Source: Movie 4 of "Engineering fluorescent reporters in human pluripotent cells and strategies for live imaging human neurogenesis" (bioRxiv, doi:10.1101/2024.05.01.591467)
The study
The authors use the piggyBac transposon system to make human pluripotent stem cell lines carrying fluorescent reporters, differentiate them into spinal cord or cerebral cortex neural rosettes, and film cell behaviour in the living tissue.

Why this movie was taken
It is the whole-rosette overview for the cortical part of the study. Human iPSCs (ChiPS4 line) stably expressing F-Tractin-mKate2, a reporter that binds filamentous actin, were differentiated into cortical rosettes and imaged at about day 28-30. No drug or perturbation is described. There is one panel and one channel, shown in grey: brighter means more F-Tractin. The centre of the rosette is the apical side and the periphery is basal. Live confocal imaging with a 63x objective; whether each frame is a single plane or a projection is not stated. The printed clock runs from 0 to 24.625 h over 198 frames, so about 7.5 min per frame (the methods give 310 s). Scale bar 20 µm. The black strip at the right edge of the last frame contains no image data.

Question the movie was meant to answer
Where is F-Tractin located in the cells of a living cortical rosette, and how do its distribution and the cells' behaviour change over about a day?

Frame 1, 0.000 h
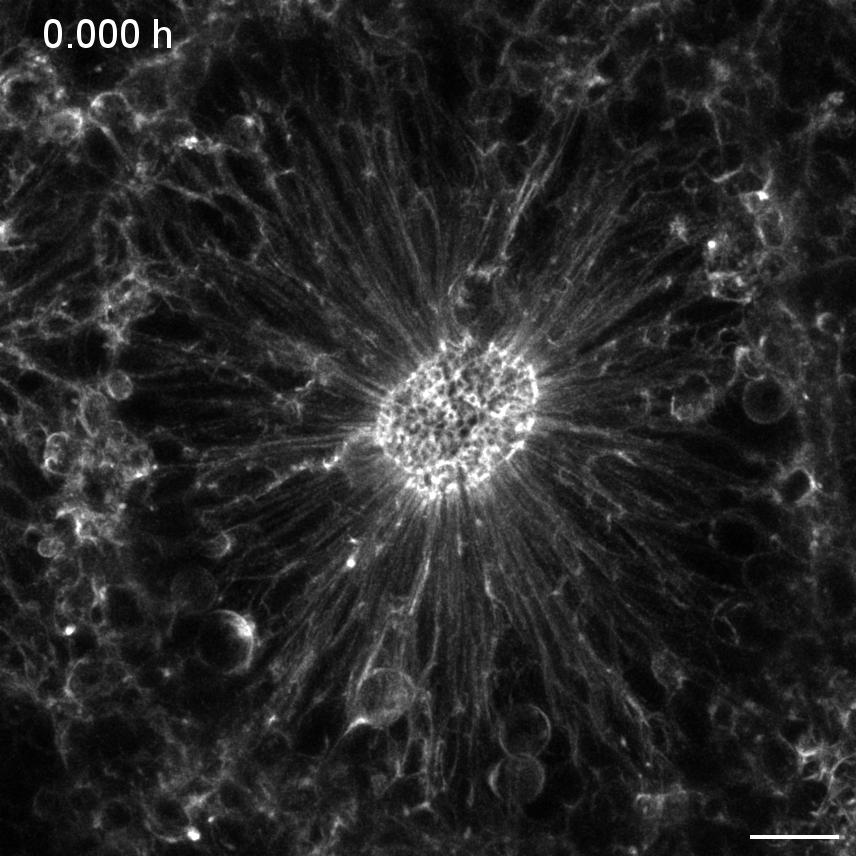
The rosette is a self-organised neuroepithelium, a dish-grown counterpart of the early cortical ventricular zone. Its progenitors span the wall as thin, elongated cells, with small apical endfeet joined around the centre and processes reaching basally. In such epithelia, actin belts at the adherens junctions hold the endfeet together, nuclei move along the cell's length and normally divide at the apical side, and newborn neurons withdraw their endfeet and move basally. F-Tractin-mKate2 reports where filamentous actin sits during these behaviours, so the day-long film tests whether this architecture persists while individual cells change.

At the start the tissue is strongly polarised. F-Tractin is most concentrated in the apical domain, about 35 µm across, where it forms a mesh of tiny rings, probably the junctional belts of many endfeet seen face-on. Fainter cortical actin outlines the processes that radiate from it for several tens of micrometres. A few are brighter and kinked with irregular side branches, perhaps neurons or migrating cells threading between progenitors.

Basally the order gives way to a tangle of processes and rounded cells, one with an actin cap on one side. These could be basal divisions, newborn neurons or dying cells; one frame cannot tell.

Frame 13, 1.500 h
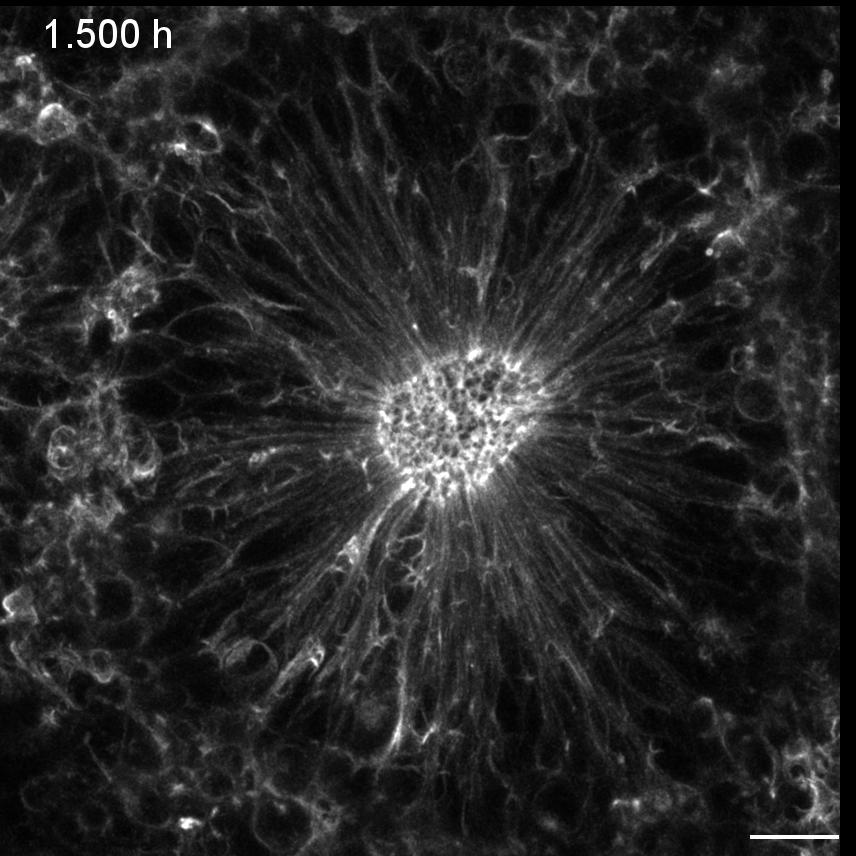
The rosette keeps its apical actin mesh while individual cells remodel within minutes. The clearest case is an F-Tractin-poor body that swells against the apical surface. A dark spindle nears the mesh at 0.375 h, becomes an ovoid about 14 µm across by 0.5 h, rimmed by cortical actin and bent neighbouring processes, and persists to 0.875 h. By 1.0 h it has shrunk to about 10 µm with bright actin on its basal side, and by 1.125 h spiky, branched actin strands occupy its place. Its position, size and duration would fit a progenitor rounding for mitosis. However, its interior stays at about half the brightness of the surrounding wall throughout, it shrinks before vanishing, and no daughters appear. Cytoplasmic reporter should spread through a mitotic cell once its nuclear envelope breaks down, so a transient swelling, or a weakly expressing cell, is at least as likely.

Basally, the actin-capped sphere is gone by 0.25 h. Another, about 12 µm across, appears nearby by 0.875 h with an apical-facing crescent, gains a brighter surface meshwork by 1.0 h, and still shows internal arcs at 1.5 h. Such brief rounding could be division, blebbing or movement through focus. The kinked, branched processes also change shape between frames, which supports motile protrusions rather than fixed scaffolding.

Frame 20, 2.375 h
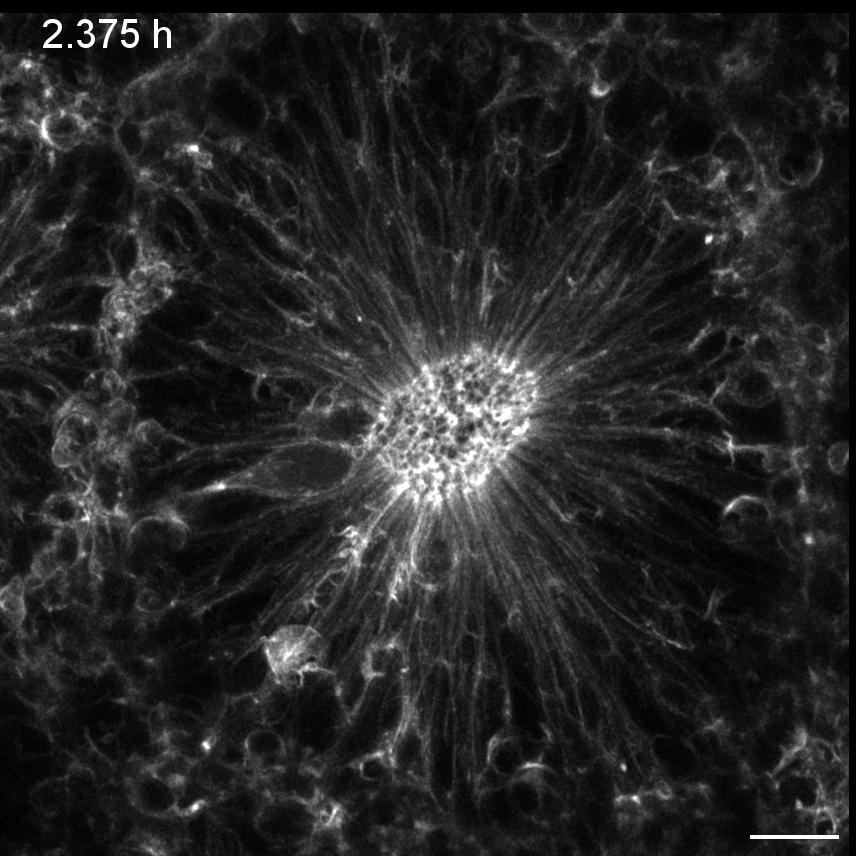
The rosette's apical actin mesh holds while cells swell and round in the surrounding wall. Beside the mesh, a spindle-shaped cell becomes distinct at 2.0 h. Its body, about 20 by 10 µm, comes close to the apical edge with a tapering basal process carrying a bright actin patch. Its interior is dark until 2.125 h, as expected if the nucleus excludes F-Tractin, then brightens by roughly half by 2.375 h. This suggests a progenitor whose nucleus has reached the apical side and whose nuclear envelope is beginning to let cytoplasmic reporter in; chromosomes are unlabelled, so that remains an inference. A neighbouring rounded dark body, present by 1.75 h, is crossed by actin filaments from 2.0 h and is irregular by 2.375 h. It shows no daughters, so a collapsing swelling is as likely as a mitosis.

Basally, the capped structure flattens to an arc at 1.75 h, then a thin-rimmed sphere forms by 2.0 h. Its rim thickens until 2.25 h, and by 2.375 h it is a filamentous, ragged-edged disc. This sequence resembles a very large bleb rebuilding its cortex and starting to contract. Ordinary blebs inflate in seconds and retract within a few minutes (PMC4632591), however, so a cycle lasting over half an hour would be unusually slow. A dying cell, or the focal plane grazing its cortex, remains possible.

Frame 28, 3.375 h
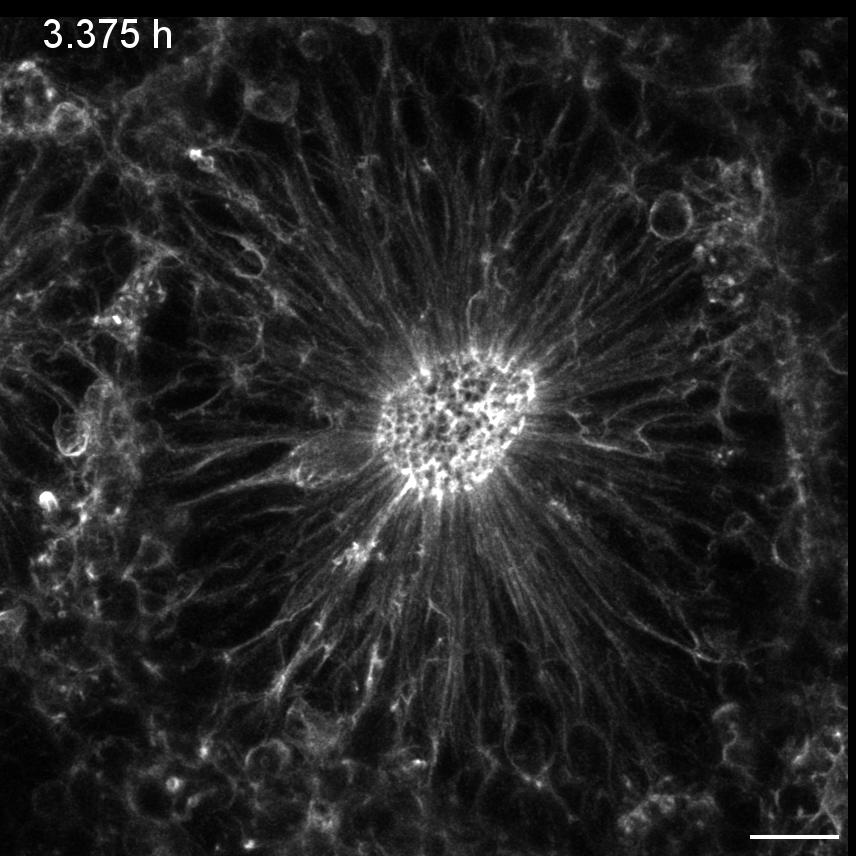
The spindle-shaped progenitor completes its approach to the apical surface, rounds up and fills with F-Tractin haze, which strengthens the mitosis reading. Its body shortens against the actin mesh at 2.5 h, and its interior keeps brightening until 2.625 h, to about twice its level before rounding. By 2.75 h it is a smooth, evenly hazy sphere about 14 µm across, as expected once the nuclear envelope no longer keeps reporter out of the nucleus. A bright actin-rich basal process stays attached throughout. Human radial glia keep their basal fibre through mitosis, whereas earlier neuroepithelial cells retract it (PMC5290330). The process indents the sphere's basal side at 2.75–2.875 h, and by 3.0 h actin bundles fill the indentation. A narrower hazy ovoid is left by 3.25 h and a wedge with processes fanning basally by 3.375 h. That is probably division followed by re-elongation, but no sister pair is resolved in this plane. The apical mesh stays intact beside it.

Basally, the filamentous disc collapses to a starburst-like actin knot at 2.5 h. A new capped sphere bulges about 13 µm farther basally by 2.75 h, expands by 3.0 h, then becomes ragged by 3.375 h. This repeat, roughly an hour after the last, suggests cyclic swelling with actomyosin retraction, probably by one cell. Whether that cell is migrating or dying remains open.

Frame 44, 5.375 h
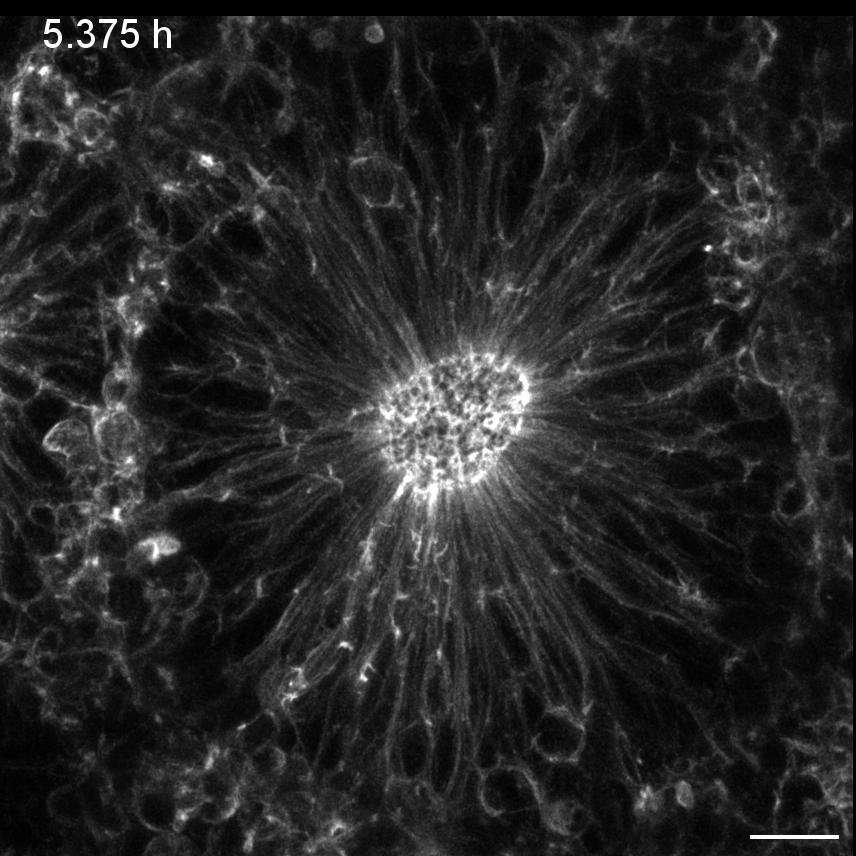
The rosette's apical actin mesh keeps its overall shape, so the endfeet appear to stay anchored through another two hours of remodelling. The wedge left after the last apical rounding thins into basal processes by about 4 h. A new outline lies against nearly the same apical edge from 4.5 h. Its interior is darkest, about 8 µm across, at 4.875 h, and filaments break it up by 5.0–5.125 h. It never becomes a hazy sphere, so a swelling or a gap between cells is likelier than mitosis.

At the border with the neighbouring rosette, a sphere about 15 µm across with a one-sided actin cap appears at 4.25 h, fades from 4.75 h and is gone by 5.0 h, like a large bleb retracting. A smaller ovoid beside it persists and becomes angular by 5.375 h, more like a whole cell. Large blebbing is therefore probably not confined to one cell. Nearby, a compact body about 6 µm across becomes intensely rich in F-Tractin by 5.0 h and stays so, perhaps a strongly contracted or dying cell.

Elsewhere basally, two thin-rimmed spheres touch at 4.875–5.0 h and lie apart by 5.25 h. They are not sisters: the upper one was already large at 4.5 h, before the lower one ballooned beside it at 4.625 h.

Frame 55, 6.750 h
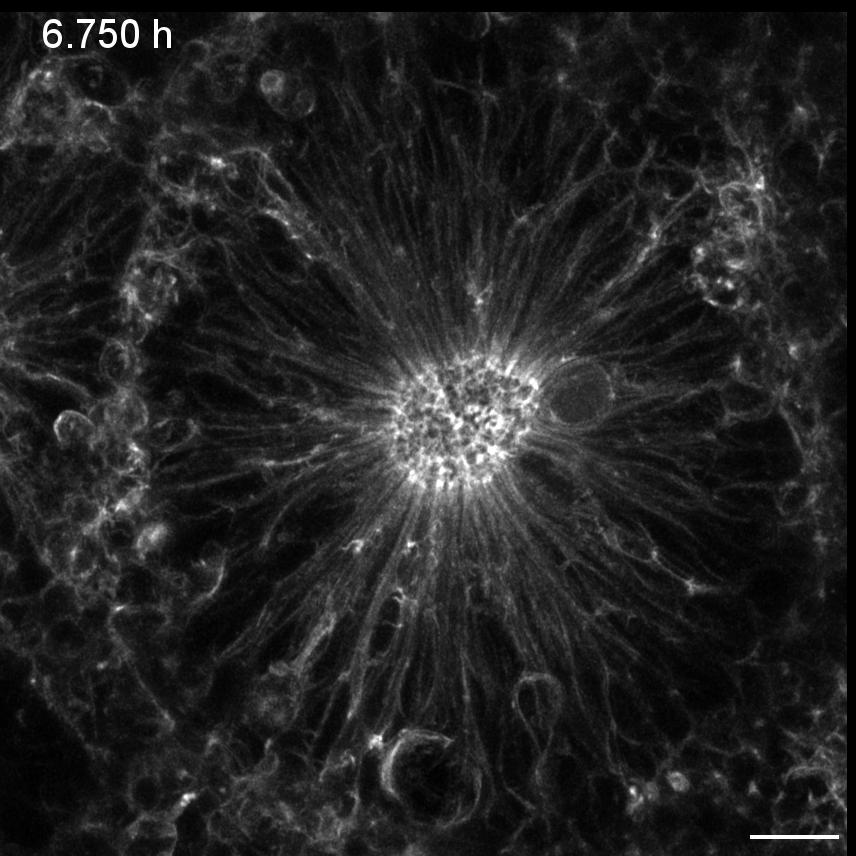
The rosette keeps its apical actin mesh while another progenitor probably enters mitosis beside it. An elongated outline borders the mesh at 6.5 h. By 6.625 h it is a rounded cell about 15 µm across, so rounding or entry into focus took under about 10 minutes. Its interior brightens by about a quarter over that step and is evenly hazy, which fits nuclear envelope breakdown letting unbound reporter spread. A second F-Tractin-rich rim lies inside the cell outline at 6.625–6.75 h, perhaps actin around the nucleus or its remnants, so breakdown may be only just under way. Chromosomes are unlabelled.

Basally, a very dark sphere opens at about 6.0 h, reaches about 21 µm by 6.25 h with a thin rim, and by 6.75 h has thick actin along one side. Its interior contains almost no reporter, far less than the rounded cell's cytoplasm. A fluid-filled space or vacuole is therefore at least as likely as a giant bleb, whose cytoplasm should carry some haze.

A smaller basal ring swells between 6.25 and 6.5 h and collapses to an arc by 6.75 h. At the neighbouring-rosette border, the ovoid I took for a whole cell rounds up again by 6.0 h and is capped by 6.75 h, so it may be blebbing too.

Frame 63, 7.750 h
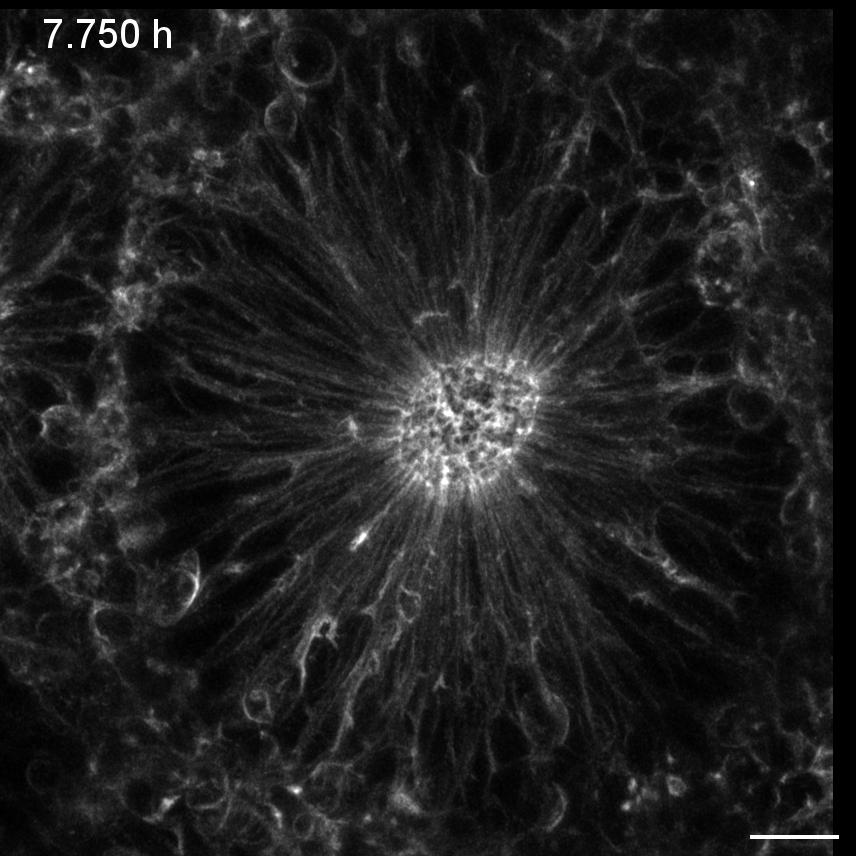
A progenitor divides beside the lumen while the apical actin mesh keeps its overall shape. At 7.0 h the cell is an evenly hazy sphere filling its cortex, with an F-Tractin-rich process at its basal pole. By 7.125 h two smaller bodies lie side by side along the mesh, with a bright actin accumulation at the basal end of the boundary between them. By 7.25 h a straight, bright apicobasal partition separates them, and one daughter elongates beside it until about 7.5 h. Cleavage was therefore perpendicular to the apical surface, so both daughters could keep apical contact. The furrow itself closed between frames, about half an hour after rounding. A separate dark body lower on the mesh at 7.0–7.25 h is not part of this pair.

Basally, the giant sphere thickens its rim, then shrinks and breaks up into a ragged tangle by 7.25 h. Actomyosin may be squeezing it shut, whether it is a bleb or a fluid-filled space.

Another basal cell shows how actin and swelling may be linked. Its actin-rich process brightens from 7.125 h, with a cup and then thin rings forming at its basal end; by 7.75 h only a small ring remains. Contraction in the process probably drives cytoplasm into a bleb. Nearby, a rounded cell builds an actin crescent on its apical-facing side that lasts from about 7.25 to 7.75 h, perhaps a contractile rear.

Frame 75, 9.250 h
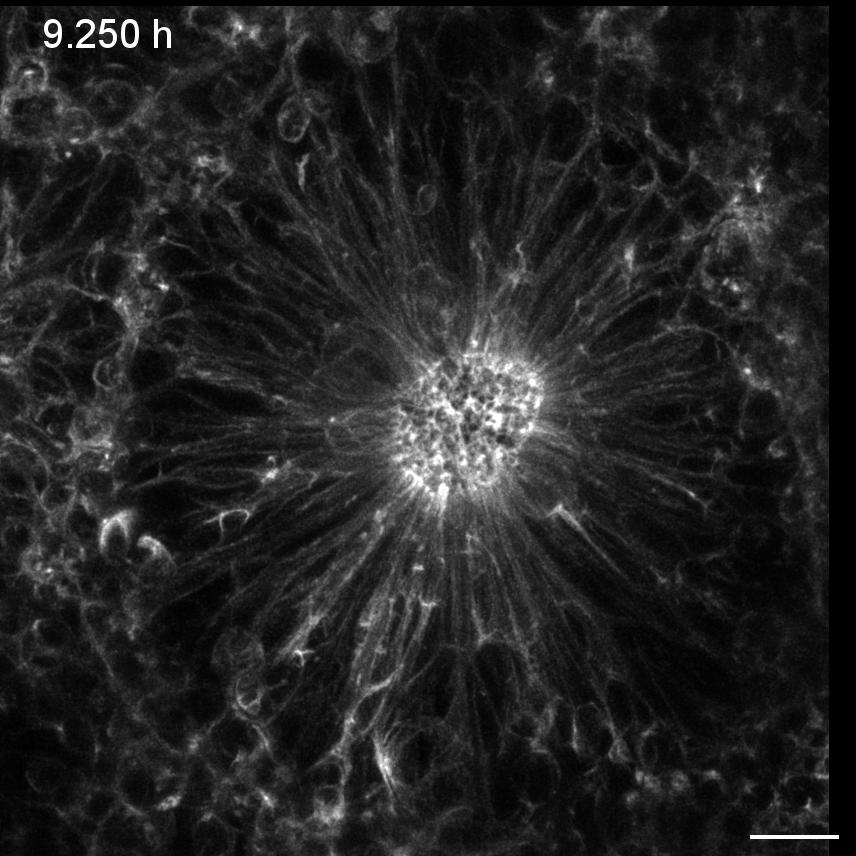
The rosette completes another apical division while its junctional actin mesh persists. A spindle-shaped body at 8.5 h becomes a sphere about 14 µm across by 8.625 h, with a bright actin node where its basal process attaches. At 9.0 h the sphere is split in two by an actin-rich line running in from that node, and at 9.125–9.25 h two hazy daughters lie side by side against the mesh. Cleavage again ran along the apicobasal axis. On the opposite side, a second hazy cell settles against the mesh at 8.75–9.25 h, with actin concentrated in its basal process. It is another probable mitotic cell, though no daughters show. Within the mesh, one opening wider than its neighbours is clear from 7.875 to 8.5 h and gone by 9.25 h, perhaps an endfoot that temporarily widened.

Basally, the rounded cell's actin crescent brightens at 8.0 h, collapses to a knot at 8.25 h, then re-forms as a dome that curls into a hook by 8.75 h. This fits repeated cortical contraction better than the steady rear I suggested. A neighbouring ring becomes a bright arch by 9.25 h. The cell with the actin-rich process swells basally at 8.0 h, shrinks, and reswells by 9.0 h without clear net displacement, so its blebbing is not yet producing obvious migration.

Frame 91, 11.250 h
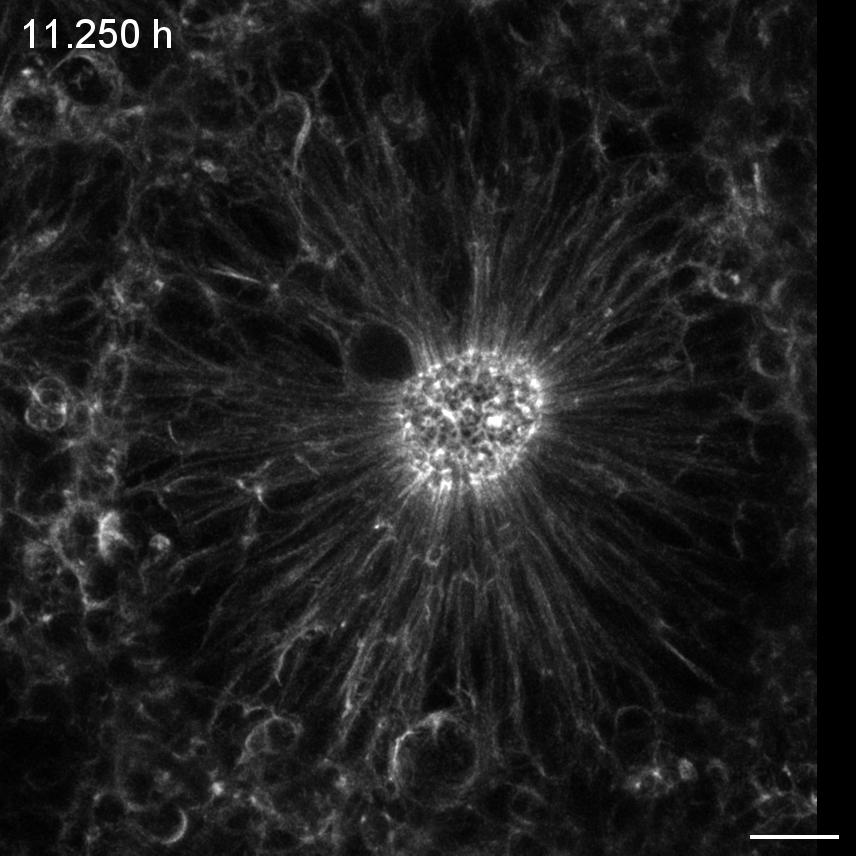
The rosette keeps its junctional actin mesh, and the daughters of the last division elongate beside it by about 9.75 h. A new sphere about 14 µm across then appears against the mesh, opening between 10.875 and 11.0 h. Its size and position would fit a progenitor rounding for mitosis, but its interior is only about 40% as bright as the surrounding wall, unlike the haze-filled cells that divided earlier. It may be a different kind of event: a transient swelling, a fluid-filled space, or a cell with little reporter.

Basally, a giant sphere forms again within about 10 µm of the site of the one at 6.25 h, well away from the cell with the actin-rich process, whose small ring collapses by 10.125 h. A one-sided actin cap is present by 9.375 h and persists at 9.875 h. A thin ring opens by 10.25 h, becoming a thin-rimmed sphere about 24 µm across and almost empty of reporter by 10.625 h. By 10.875 h actin has thickened on its apical-facing side and F-Tractin signal has entered the interior; by 11.25 h it has shrunk to about 19 µm. Cortex building before shrinkage supports actomyosin-driven closure. Recurrence at one place suggests that a particular cell or cavity swells repeatedly.

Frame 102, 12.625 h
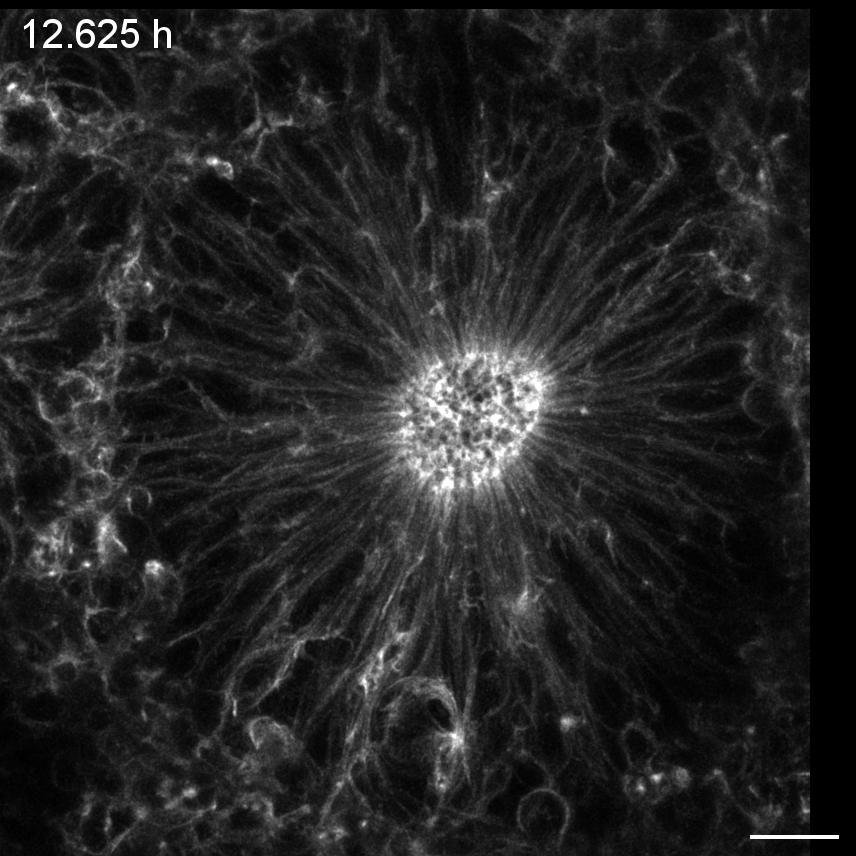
The rosette's junctional actin mesh holds while rounded bodies come and go beside it in quick succession. The F-Tractin-poor sphere shrinks to a small remnant at the apical edge by 11.5 h and is gone by 11.75 h. A second dark body is ovoid at 11.5 h, round and about 14 µm across at 11.75–11.875 h, and replaced by curved actin strands at 12.0 h. Both stay much darker than the surrounding wall and collapse without daughters, so transient swellings are at least as likely as mitoses. A hazier sphere about 14 µm across lies near the first site at 11.875–12.0 h. At 12.125 h two smaller outlines lie there, one apical and one basal, and the apical one elongates by 12.5 h. This could be a division across the apicobasal axis, or two unrelated cells.

Basally, the giant sphere collapses to a tangle by 11.5 h. At 12.5–12.625 h a rounded form returns there, with an arch of actin bundles converging on a bright node, probably renewed contraction. A neighbouring cell behaves differently: its thin-rimmed ovoid, tethered by a fine process, lasts from 11.5 to 12.375 h before crumpling, perhaps because its cortex contracts more slowly.

